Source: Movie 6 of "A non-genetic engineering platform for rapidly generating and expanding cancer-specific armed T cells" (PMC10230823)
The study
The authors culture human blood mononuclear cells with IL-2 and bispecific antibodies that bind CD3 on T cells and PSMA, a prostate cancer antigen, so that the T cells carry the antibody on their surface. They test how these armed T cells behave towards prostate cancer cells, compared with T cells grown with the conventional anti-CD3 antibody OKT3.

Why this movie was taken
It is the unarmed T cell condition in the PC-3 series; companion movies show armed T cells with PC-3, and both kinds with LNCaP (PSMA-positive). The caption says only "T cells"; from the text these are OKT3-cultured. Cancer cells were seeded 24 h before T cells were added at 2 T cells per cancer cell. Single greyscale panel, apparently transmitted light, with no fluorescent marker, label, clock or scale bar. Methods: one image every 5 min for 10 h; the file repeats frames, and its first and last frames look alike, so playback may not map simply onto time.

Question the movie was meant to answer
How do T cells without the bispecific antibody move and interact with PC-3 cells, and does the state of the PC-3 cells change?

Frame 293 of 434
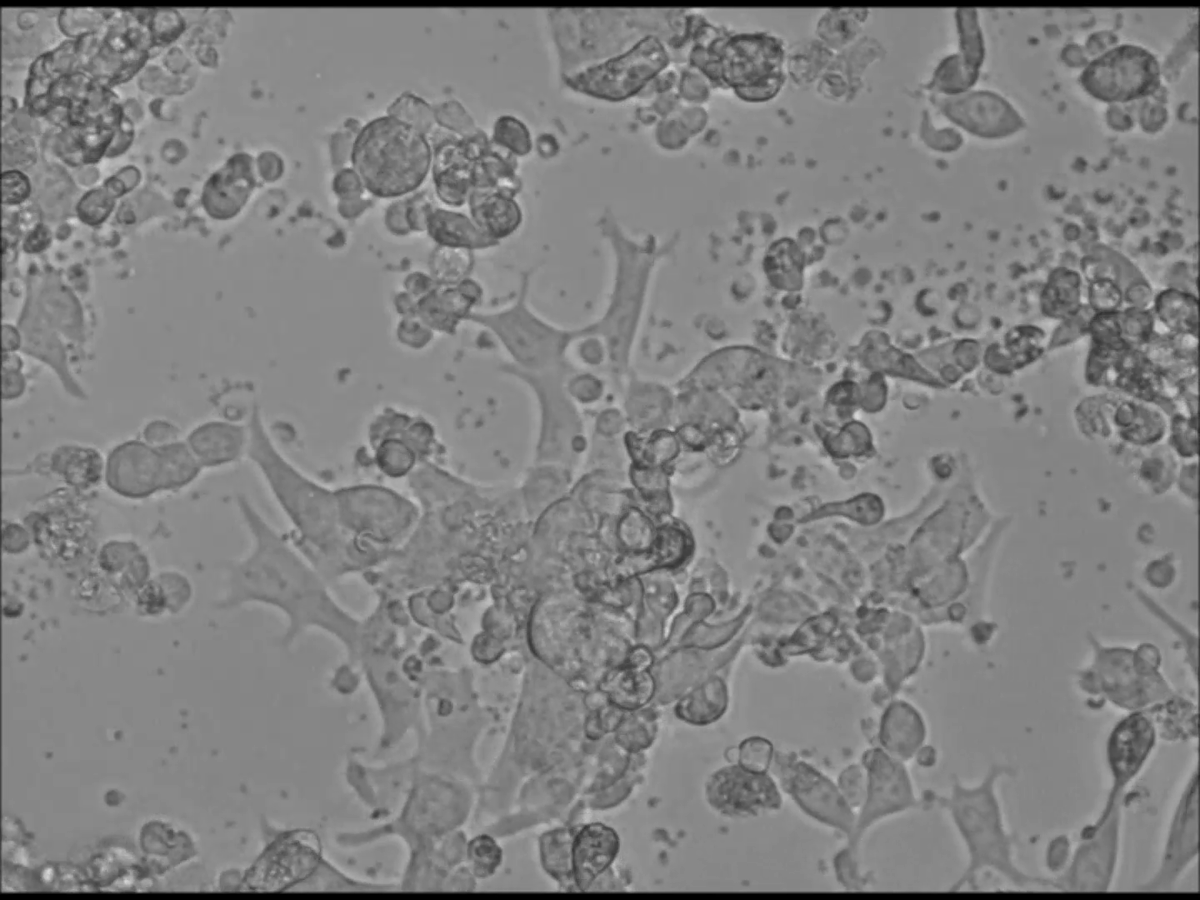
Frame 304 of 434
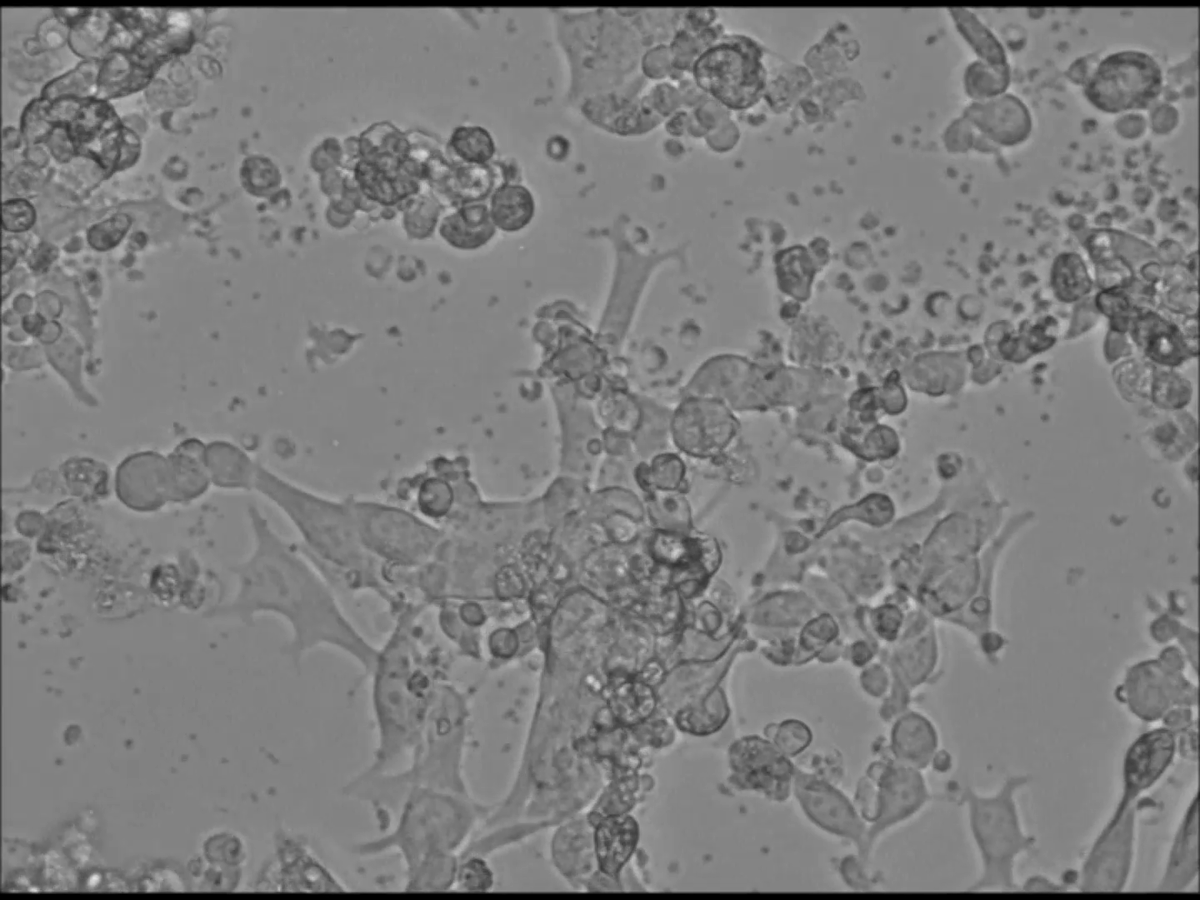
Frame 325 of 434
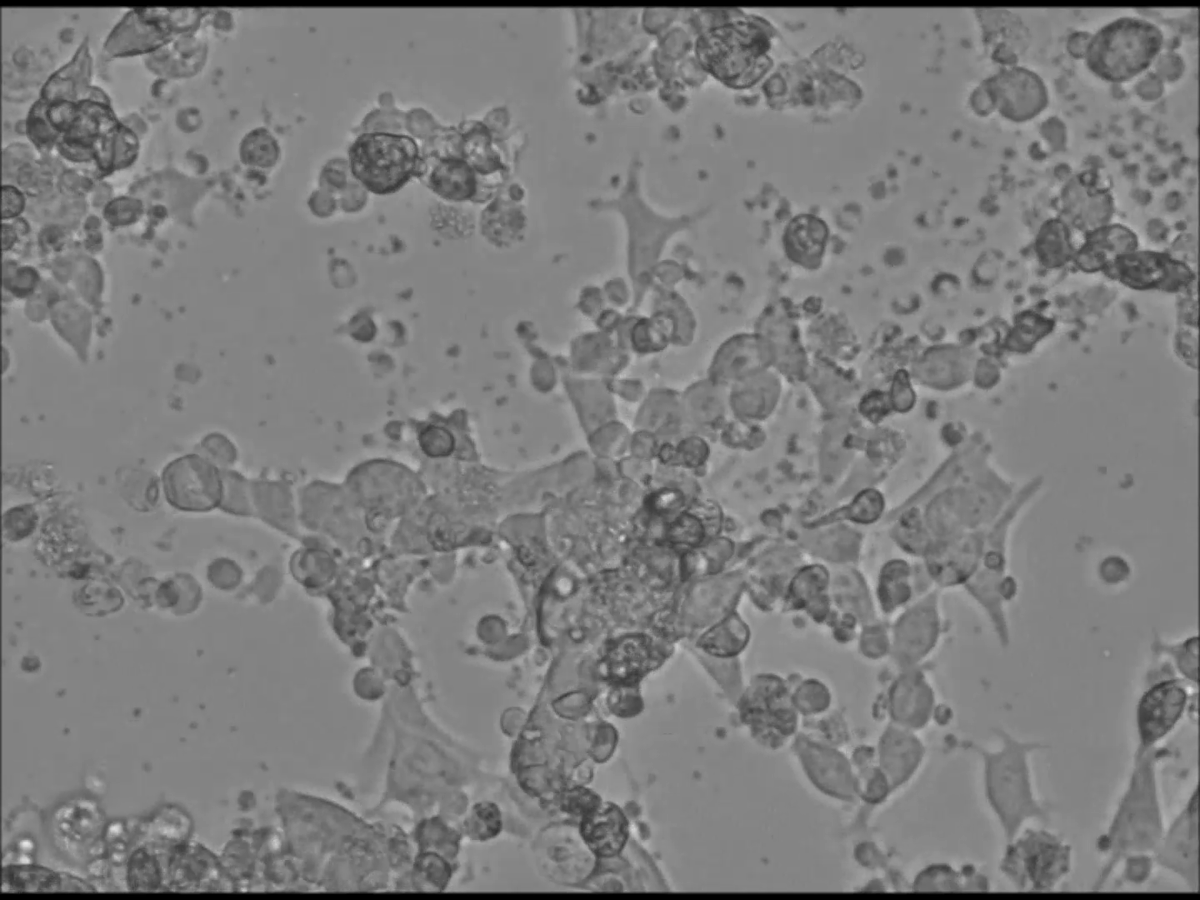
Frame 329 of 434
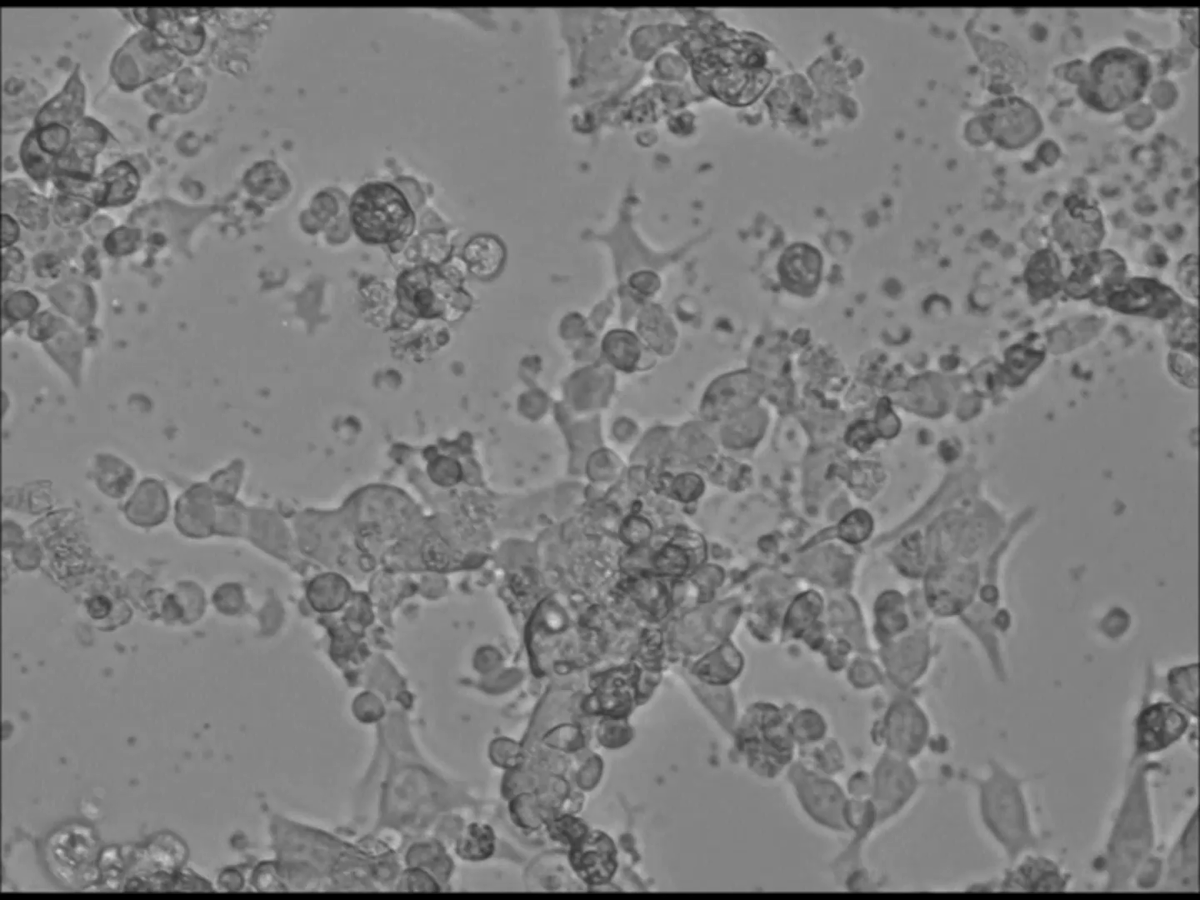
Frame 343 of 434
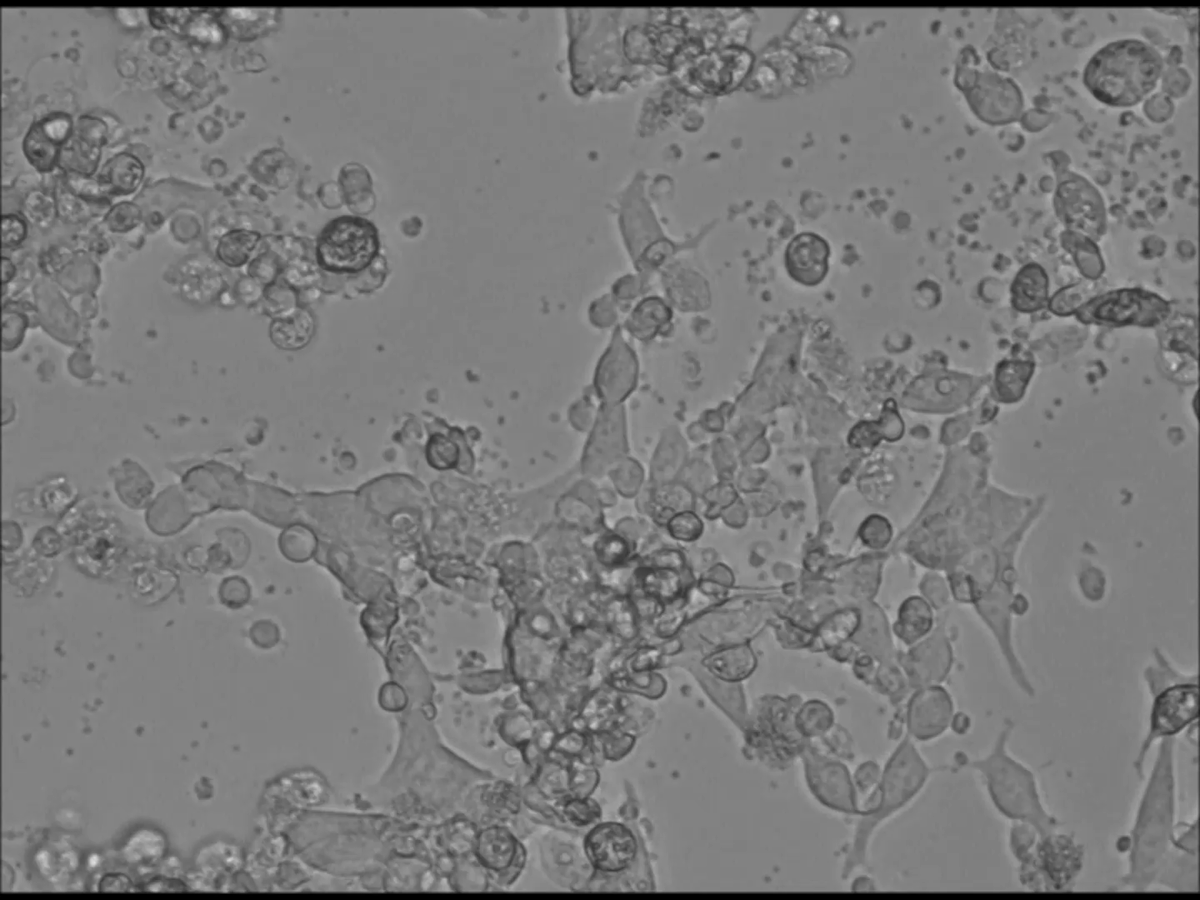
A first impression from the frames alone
Small round cells sit on a cancer cell process for well over an hour before abrupt collapse. Seen: one or two T cell-sized bodies lie on or beside the outer spike in most sampled frames from about 293 to 371, while the cell stays flat and keeps its long process; between 371 and 383 it contracts to a granular clump. At 120 distinct images, one per 5 min, that is nearly 2 h of tolerance and a collapse within about 15 min. Inference: damage may accumulate to a threshold, or contact at a distal process may deliver weaker hits than contact at the cell body. Additive sublethal hits are described in other solid tumour cells (PMC8410835); an effect of contact position on the delay would be a new question. The clean background makes this the easiest place to test it.

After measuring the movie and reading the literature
Small attached bodies, then a late moving cell
One flat cancer cell kept its shape for about two hours with two small round bodies on it and broke into blebs 15-20 minutes after a larger, faster-moving cell reached it, so the claimed two-hour delay after T cell contact is not shown; the paper's own figure also suggests the movie is really armed T cells with LNCaP.

What cannot be tested comes first: nothing in this movie labels T cells, death or damage, only one collapsing cell was followed, and late arrivals without collapse were not counted. The cause of death is therefore inference.

The first reader saw something real. A flat cancer cell at the edge of the right-hand sheet keeps a long process with two round bodies on or beside it in every distinct image from 293 to 376, about 115 min at one image per 5 min. It spreads and extends meanwhile. At 376 the process shortens; by 379-383 the cell is a cluster of blebs. Frame 379 is out of focus, but later sharp frames confirm the collapse.

Whether the bodies are T cells is doubtful. The darker one fits at 9.5 px radius or less in 17 of 17 images, the ring-like one at 10.5 or less in 16 of 17, against 11-16.5 px for 14 hand-picked free T cells. Two measurements weaken this. An automatic reference did not separate the sizes, and the darker body moves round the other by about 6 px per image, part of it fit error and cell deformation. Small live lymphocytes remain possible.

A third body was missed. It fits at 13-15.5 px in 16 of 16 images, moves about 19 px per image, crosses the open gap, shows a tail at 361 and rests on the upper spike until 376, 15-20 min before retraction. Other small cells gather on the inner edge and a neighbour rounds up. So the background is not clean, and a two-hour delay after T cell contact is not shown. Ordinary killing after late contact is my preferred reading, at about even odds. Against it, a round body touched the top of the adjoining cell for about 85 min without collapse, and a cell in the Movie 3 file bore T cell-sized bodies for about 3 h before collapsing.

The condition is probably not the captioned one. All three time panels of Fig 3D for hole-knob armed T cells with LNCaP show this field, and two Fab-scFv panels match the file captioned scFv-Fab. The match is by eye, and Suppl. Fig 6 could not be displayed. If right, the killing is what the paper reports for that condition, and this movie is no evidence that unarmed T cells kill PC-3.

Delayed and multi-hit killing is established (PMC8410835; PMC4011687). The contact-position idea stays an open question that this movie does not address.

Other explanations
1. Accumulated sublethal hits, including from the small bodies if they are live lymphocytes (25%). For: long contact then abrupt death; known in melanoma; the Movie 3 cell. Against: no damage readout; a new cell arrived just before death.
2. Death linked to neighbours (15%). For: a neighbour rounds at 368-372 and another nearby cell turns granular at 376-383. Against: two spindle cells touching that granular clump stay spread to 429.
3. Soluble factors or late culture decline (8%). For: many cells are lost by then. Against: the same two spindle cells survive.
4. Focus artefact (2%): excluded as the cause by the later sharp frames.
Effect of distal against cell-body contact: not testable with 1 event.

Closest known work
Nearest opened: PMC8410835, additive cytotoxicity. Same: solid tumour cells often survive single T cell contacts and die after several. Differs: labelled motile CTLs, perforin and damage reporters, many events; here one unlabelled cell.
PMC4011687 (opened): CTLs attach to keratinocytes for many hours before apoptosis (average 21 h). Same: prolonged attachment, then death. Differs: primary mouse cells, labelled CTLs, caspase dye.
Abstract only: PMC7386628, delayed multi-hit killing by simulation; PMC5216932, slow FasL killing of adherent targets by NK cells.
Left as new: only the question of contact position, for which one search gave no direct test and this movie gives no evidence.

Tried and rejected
Threshold segmentation returned no objects. Seeded edge fits replaced it; some failed (one reference cell, the motile cell at 347 and 376; a check: ring-like body at 332 and 350 hit the lower limit). Automatic size reference: not discriminating. Fits of the top-edge body: unstable. 'The small bodies do not crawl': withdrawn. 'Unarmed T cells kill PC-3': not supported, given the Fig 3D match. Five movies were opened, the limit; the other decoded folders were left unread.

